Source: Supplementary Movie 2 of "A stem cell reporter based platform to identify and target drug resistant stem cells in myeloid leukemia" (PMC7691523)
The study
The authors work with a mouse model of blast crisis chronic myeloid leukemia (bcCML), made by putting BCR-ABL and NUP98-HOXA9 into blood stem/progenitor cells. They test what the cell surface protein syndecan-1 (Sdc1) does in these leukemia cells, including by live imaging in the bone marrow.

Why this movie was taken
It is the control (shCTRL, control shRNA) for a matching movie of Sdc1 knockdown cells. Leukemia cells were transplanted into an irradiated dsRed NOD SCID mouse, and the exposed calvarium (skull bone) of the living, anaesthetised mouse was imaged by confocal microscopy 10–15 days later. Green: donor leukemia cells (GFP; the figure legend attributes it to the shRNA vector, the movie caption calls them Msi2 reporter cells). Magenta: recipient cells (actin-dsRed). Cyan: blood vessels, labelled by injected anti-VE-cadherin. One panel. White arrowheads, where present, mark individual cells being followed. Frame interval, duration and scale are not stated.

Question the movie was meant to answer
Where are the control leukemia cells relative to the vessels and marrow, and do individual cells move, and how fast?

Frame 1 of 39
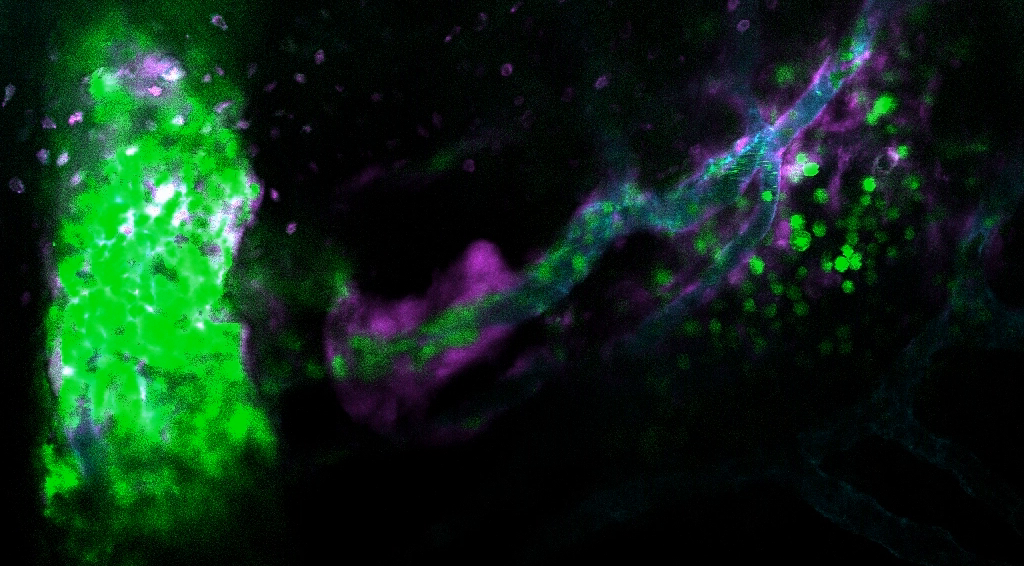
Blast crisis leukemia cells have colonised the skull marrow of a living, irradiated mouse, and they differ sharply in how crowded they are from place to place. In one compartment the GFP-positive donor cells are packed almost edge to edge. Host dsRed cells are reduced to a rim and thin gaps between them, consistent with a marrow cavity taken over by expanding leukemia, though signal saturation there hides many cell borders. The small, spaced dsRed cells in the dark surroundings are probably osteocytes embedded in bone, which would make the dark zones mineralised matrix.

A VE-cadherin-lined vessel runs from near this mass and branches amid a dsRed network, probably perivascular stroma. Discrete, rounded leukemia cells lie scattered beside the branches, and GFP signal also overlaps the vessel; one optical view cannot say whether those cells are inside the lumen or against its wall.

Marrow vessels normally let blood cells enter and leave and, with stroma, supply adhesive and chemokine cues. Syndecan-1, a heparan sulfate proteoglycan, can bind matrix and such signals, so its loss could alter adhesion or migration. These control cells retain Sdc1 and set the baseline: the scattered cells, with space around them, should be the easiest to test for movement, which a single frame cannot show.

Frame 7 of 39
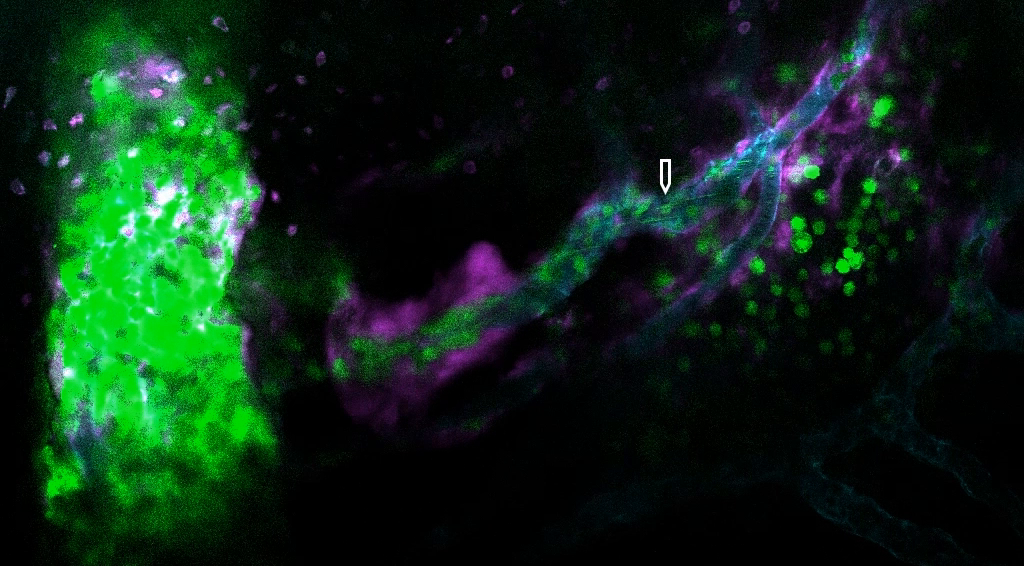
Leukemia cells are behaving in two ways: nearly all those in the marrow space stay put, while some of those associated with the vessel are moving, probably carried by blood. The rounded cells and small clusters beside the branches keep their positions relative to each other, which suggests they are lodged among stroma and neighbours. One rounded marrow cell has shifted by about a quarter of its diameter, too little so far to call migration. A round GFP-positive cell in the side branch has gone, and a compact cell that then appeared by the wall of the main vessel has gone too, while adjacent marrow cells stay in focus, so a shift of the imaging plane is unlikely. GFP also breaks into short streaks along the vessel, as expected when cells travel appreciably during a single scan.

This supports a position inside the lumen for at least some of the vessel-overlapping cells, which the first note left open. The newly marked cell in the wider segment still appears compact, so it may be slower, perhaps rolling or briefly touching endothelium; its motion is not yet established. No cell is seen crossing the vessel wall.

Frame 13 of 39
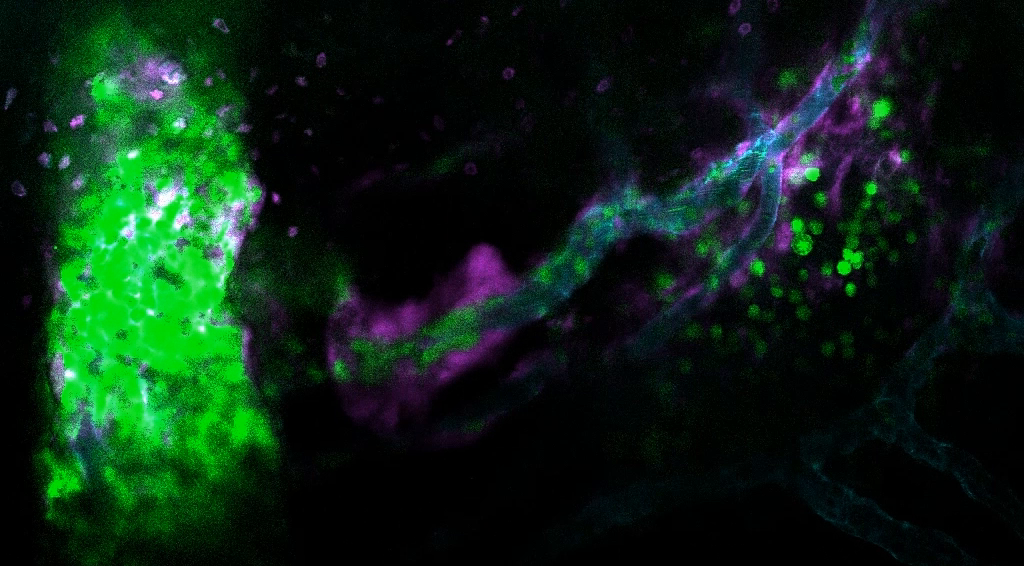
Leukemia cells keep passing through the vessel while almost all their neighbours in the marrow stay lodged. The cell marked earlier in the wider segment is no longer at that spot, and a faint cell is then marked at the branch point. If it is the same cell, it travelled roughly nine cell diameters along the vessel between two distinct scans, but nothing seen on the way proves its identity. A much brighter GFP-positive body, a single cell or small clump, then appears at the junction and is gone by the current frame. Its outline is sliced into offset strips, as expected for something moving while it is scanned.

This fits intraluminal transport by blood and weakens the idea of lasting endothelial contact for the first marked cell. Not every cell here is swept along: a small GFP cell at the mouth of the lower branch stays in place while others come and go, so it is probably adherent to endothelium or just outside the wall. Adjacent frames repeat one scan, so the bright body was seen in only one distinct scan and its dwell time cannot be judged.

In the marrow, one rounded cell keeps edging toward a neighbouring pair and is now about half a cell diameter from where it started, a first hint of slow crawling. No exit into marrow is visible.

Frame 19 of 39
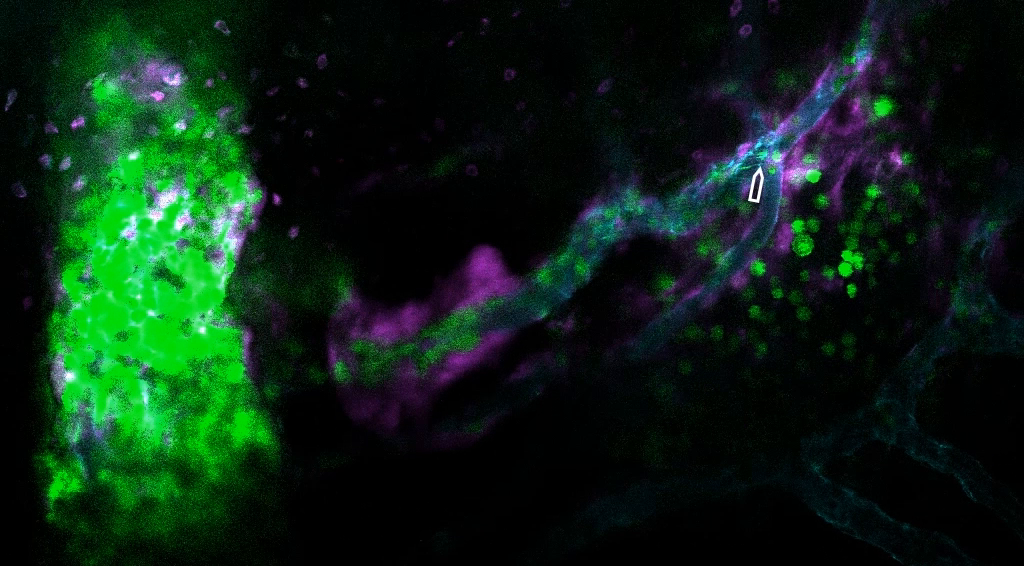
Leukemia cells continue to travel inside the vessel, and a second marked cell now appears to repeat the first one's route. A compact GFP-positive cell shows up against the wall of the wider segment just before the fork, then is gone from that spot, and the marker moves to a smaller GFP spot at the junction. If it is one cell, it covered about three cell diameters between distinct scans, in the same direction as before, which favours flow toward the junction. Identity is uncertain, because another GFP-positive body was already at the junction while the first position was still occupied.

That other body, drawn out when it arrived, is still there one scan later as a rounded cell, beside the small cell that has persisted at the lower branch mouth. It has therefore probably slowed or stuck where the vessel divides, although two scans cannot show firm arrest.

The marrow is not entirely still. One rounded leukemia cell has crept about one cell diameter since the start, in small steps in one direction, and now lies against a neighbouring pair, while cells around it barely moved. Such lone progress is hard to explain by drift and is probably active crawling, as described for single leukemia cells seeding the marrow in an AML model (PMC6446728). Other marrow clusters stay lodged, and no cell crosses the vessel wall.

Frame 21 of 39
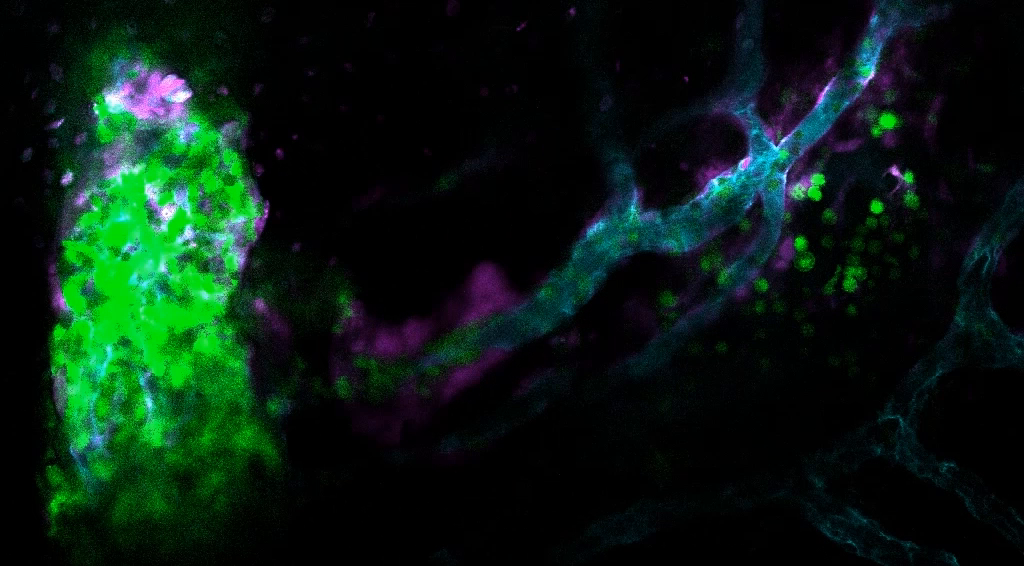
The marrow itself has probably not changed here. The focal plane has moved to another depth, because packed mass, vessels, stroma and bone cells all change together, far too widely for cell migration. The new plane shows more of the tissue's layout. The main vessel is joined by several VE-cadherin-lined tributaries or branches, so blood-borne leukemia cells have more than one possible route through the junction.

Inside the crowded compartment, VE-cadherin strands, only faint at the previous depth, run clearly between the GFP-positive cells, and a sizeable dsRed patch lies at one end. The leukemia therefore surrounds surviving vessels and host tissue, and the first note's picture of host cells reduced to a rim and thin gaps held for only one depth.

Most scattered marrow cells keep their lateral positions, supporting their being lodged; others that dim or brighten have probably just changed focus. The marrow cell that had been creeping cannot be followed securely across the change of depth. A small GFP spot is still at the mouth of the lower branch, where one persisted before, while the cell that had paused at the junction is no longer at its spot and another lies at the junction's opposite edge. None can be matched to the previously marked cell.

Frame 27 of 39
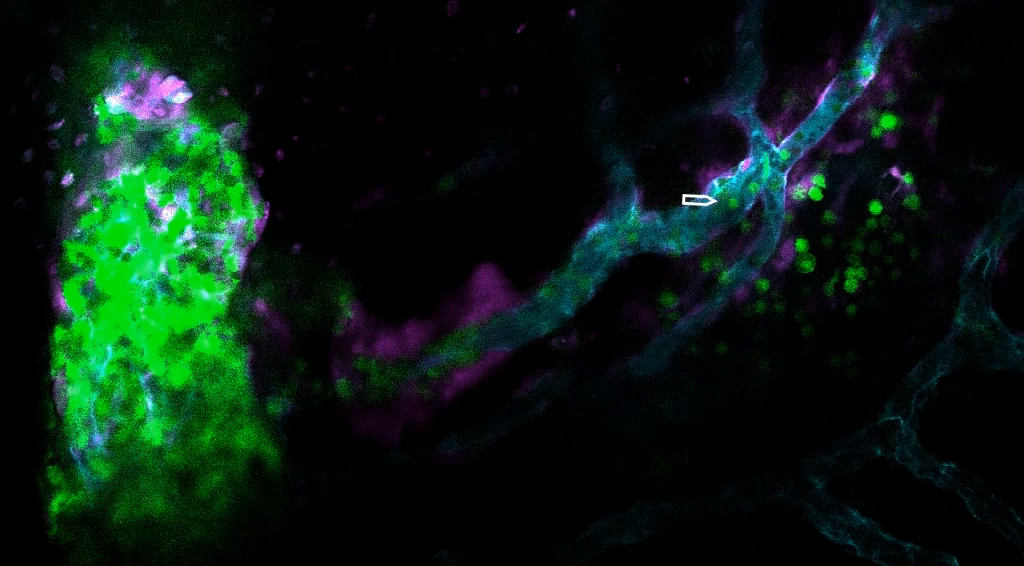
Leukemia cells keep being carried through the vessel junction, and one may have used a side branch. A bright GFP-positive body, probably a small clump, appears at the junction, cut into offset strips by its motion during scanning. It is then gone, and a fainter cell is marked in the upper branch. Next, three GFP-positive bodies appear at once where none lay in the preceding scan: a marked compact cell in the wider segment, a second compact cell nearer the fork, and an elongated body at the mouth of the upper branch. They look like a train of cells strung out along one path.

These cells could be moving from the wider segment through the junction into the branch, or draining the opposite way. The order of the marked positions fits the first, but identity is lost between scans, so direction stays provisional and no absolute speed can be assigned.

Two small GFP cells persist while others come and go, one at the junction's edge and a dimmer one at the lower branch mouth, so both are probably adherent or just outside the wall. The scattered marrow cells also hold their positions at this steady focal depth, which strengthens the contrast between lodged and blood-borne cells. No cell is seen entering the marrow.

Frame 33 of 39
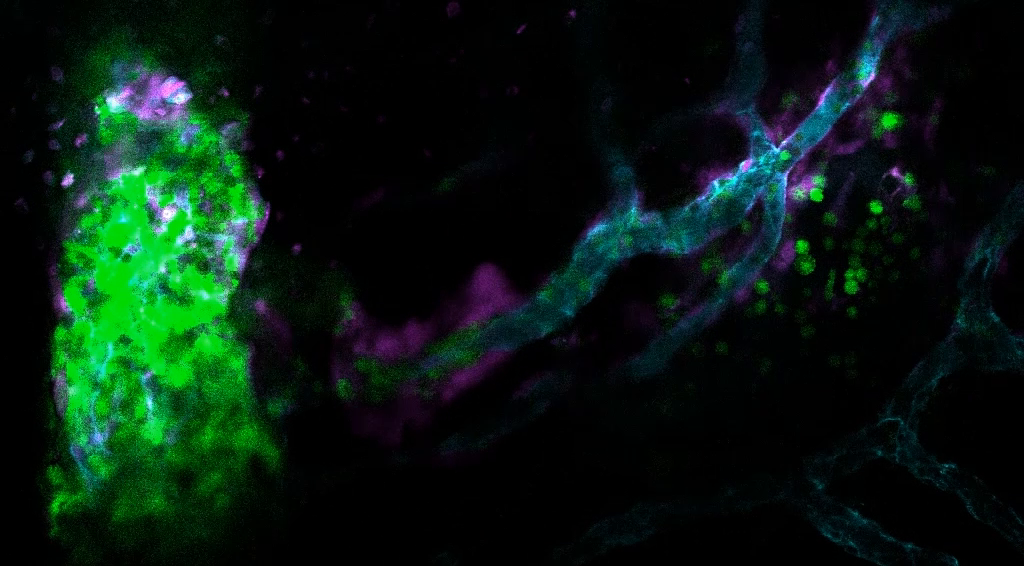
Blood flow has probably swept a group of leukemia cells out of the junction, leaving it nearly clear and showing that traffic here is intermittent. Two compact cells in the wider segment and the elongated GFP body at the branch mouth were present together. By the next distinct scan both compact cells are gone, only a broken remnant of GFP lies at the mouth, and a faint cell is marked in the upper branch; that cell then vanishes too.

This order favours flow from the wider segment through the junction into the upper branch, but the cell seen there could be any of the earlier ones, so direction remains provisional. If it was the marked cell, it covered roughly seven cell diameters between scans.

A dsRed-positive body briefly occupies the junction and is gone by the current frame, probably a host blood cell sharing the same stream. The small GFP cell at the junction's edge outlasts all of these, which strengthens the case that it is adherent or outside the wall. The dimmer cell at the lower branch mouth also outlasts them but is now drawn out along the branch, as if its hold were loosening.

Marrow cells remain lodged. A rod-shaped one there turns slightly and slims without changing place, which could be shape change or a small focus shift. None is seen crossing the endothelium.

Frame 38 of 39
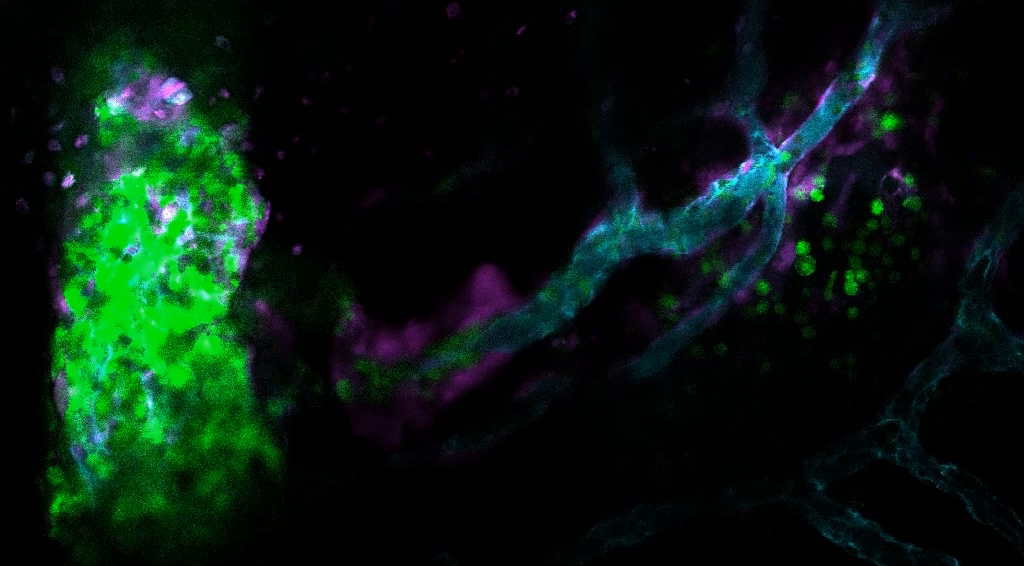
Leukemia cells are again reaching the junction after the brief clearing, so traffic through this vessel continues in bursts. A compact GFP-positive cell first appears in the wider segment. By the next distinct scan it is gone and an elongated GFP body lies across the junction toward the lower branch, where none lay before. This repeats the order seen for the marked cells, although identity is again not proved. The elongated body is probably a blood-borne cell stretched by motion during scanning, or one deformed or slowed where the vessel divides.

The dim cell that had long held the lower branch mouth has now lost its place. Having been drawn out along the branch, it is gone from the mouth, and only a fainter spot lies about one cell diameter farther in. It may have detached or slid along the wall, while the small cell at the junction's edge stays in place and in focus. Its earlier persistence was therefore probably reversible holding rather than permanent lodging.

The scattered marrow cells hold their positions at this depth; small brightness changes fit slight focus drift. Even the rod-shaped cell stays put, so elongation alone is not evidence of migration. For these Sdc1-retaining controls, the large movements are probably passive transport by blood, and only the one creeping cell seen earlier suggests crawling. No cell is seen crossing endothelium, and without time and scale no absolute speed, nor any role for Sdc1, can be read from this movie alone.

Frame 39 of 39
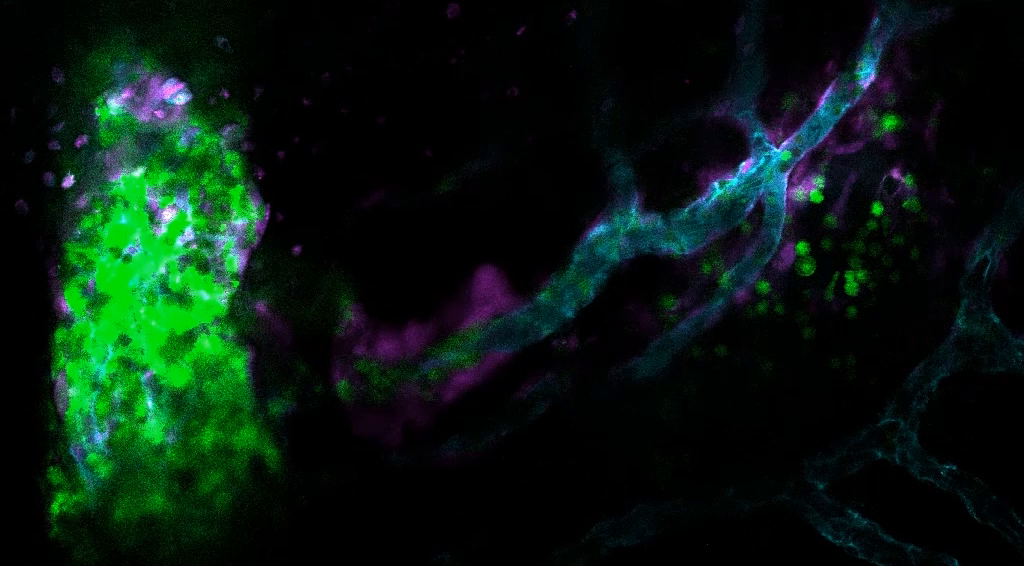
The elongated leukemia cell at the mouth of the lower branch has left or moved out of focus, most likely carried on by blood. Only a faint GFP trace remains where it lay, while the small GFP cell beside it and the nearby vessel walls stay sharp, so a shift of the whole imaging plane is unlikely. This favours a passing cell over one firmly lodged at the fork, although brief slowing remains possible. No matching bright cell appears in any branch, so its exit route and the flow direction are still unknown.

The small GFP cell remains at the junction's edge, again fitting firm adhesion or a position just outside the endothelium. Marrow cells, including the rod-shaped one, also hold their places. The movie therefore ends with the same contrast: transient cells within the vessel and lodged cells around it, with no visible crossing between the two.

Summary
Blast crisis leukemia cells occupy this skull marrow in two main ways: one compartment is densely packed, while rounded cells and small clusters lie scattered among host stroma beside a branching VE-cadherin-lined vessel. Time is given only as frame numbers, because the interval is unknown; adjacent frames mostly repeat a scan, so the 39 frames hold about 20 distinct ones.

In frames 1–19, GFP-positive cells appear, streak and disappear along the vessel, most likely carried by blood, while nearly all scattered marrow cells keep their positions. One rounded marrow cell creeps about one cell diameter and comes to lie against a neighbouring pair. By frame 21 the focal plane has changed, exposing more branches at the junction and clearer endothelial strands within the packed leukemia. From frame 23, more cells pass through the junction. It is nearly clear by frame 33, another cell has arrived by frame 37, and by frame 39 that cell has left or gone out of focus.

Some cells resist the stream. A small GFP cell holds the junction's edge to the end, and a dimmer one holds the lower branch mouth until it stretches at frame 33 and is lost from that spot by frame 35. The vessel therefore seems to transport leukemia cells intermittently past a largely stationary marrow population, with no visible crossing of endothelium.

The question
The movie answers this partly. Location is clear within single optical planes: control cells pack one marrow compartment, lie scattered beside the vessel, and overlap its lumen (frames 1 and 21). Individual cells change position or vanish within the vessel (frames 1–19, 23–33 and 35–39), whereas marrow cells mostly stay put within each focal depth. The large movements are probably passive transport by blood; the one creeping cell is probably active, which fits single AML cells migrating in calvarial marrow in another model (PMC6446728).

Absolute speed cannot be given, because interval and scale are missing. In relative terms, the marked vessel positions shift by about three to nine cell diameters from one distinct scan to the next, if each pair is one cell; the creeping marrow cell averages little more than a tenth of a diameter. The marked order, wider segment to junction to upper branch, recurs, but cell identity is lost between scans and direction is provisional. In the matched knockdown movie, marked cells are followed through many successive scans in short steps. That fits slower movement, but one field each, at different sites and with flow unmeasured, cannot assign the difference to Sdc1.

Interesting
First, two small GFP cells hold the vessel junction while others come and go: one at its edge (frames 21–39) and one at the lower branch mouth (frames 3–33), which is then lost. The fork could favour adhesion through disturbed flow or local endothelial ligands, or the cells may sit outside the wall. Persistence is fairly certain; adhesion is not. Fast z-stacks with a lumen dye, then integrin or selectin blockade, would test this.

Second, endothelial strands and a dsRed-positive patch persist within the packed leukemia (clearest from frame 21). Surviving vessels and host cells may support its growth; in AML, endosteal endothelium is degraded while central marrow remains vascularised (PMC5766835). Their presence is likely, but support is speculative. Perfusion dye, host-cell markers and serial imaging during expansion could test it.

Third, a single marrow cell creeps while its neighbours stay still (frames 1–19). It could be a motile minority, a cell drawn to its neighbours, or one moving in a cleared gap. The displacement is clear; the cause is unknown. Timed z-stacks tracking many cells per field, in control and knockdown marrow, would show how common this is and whether it needs Sdc1.

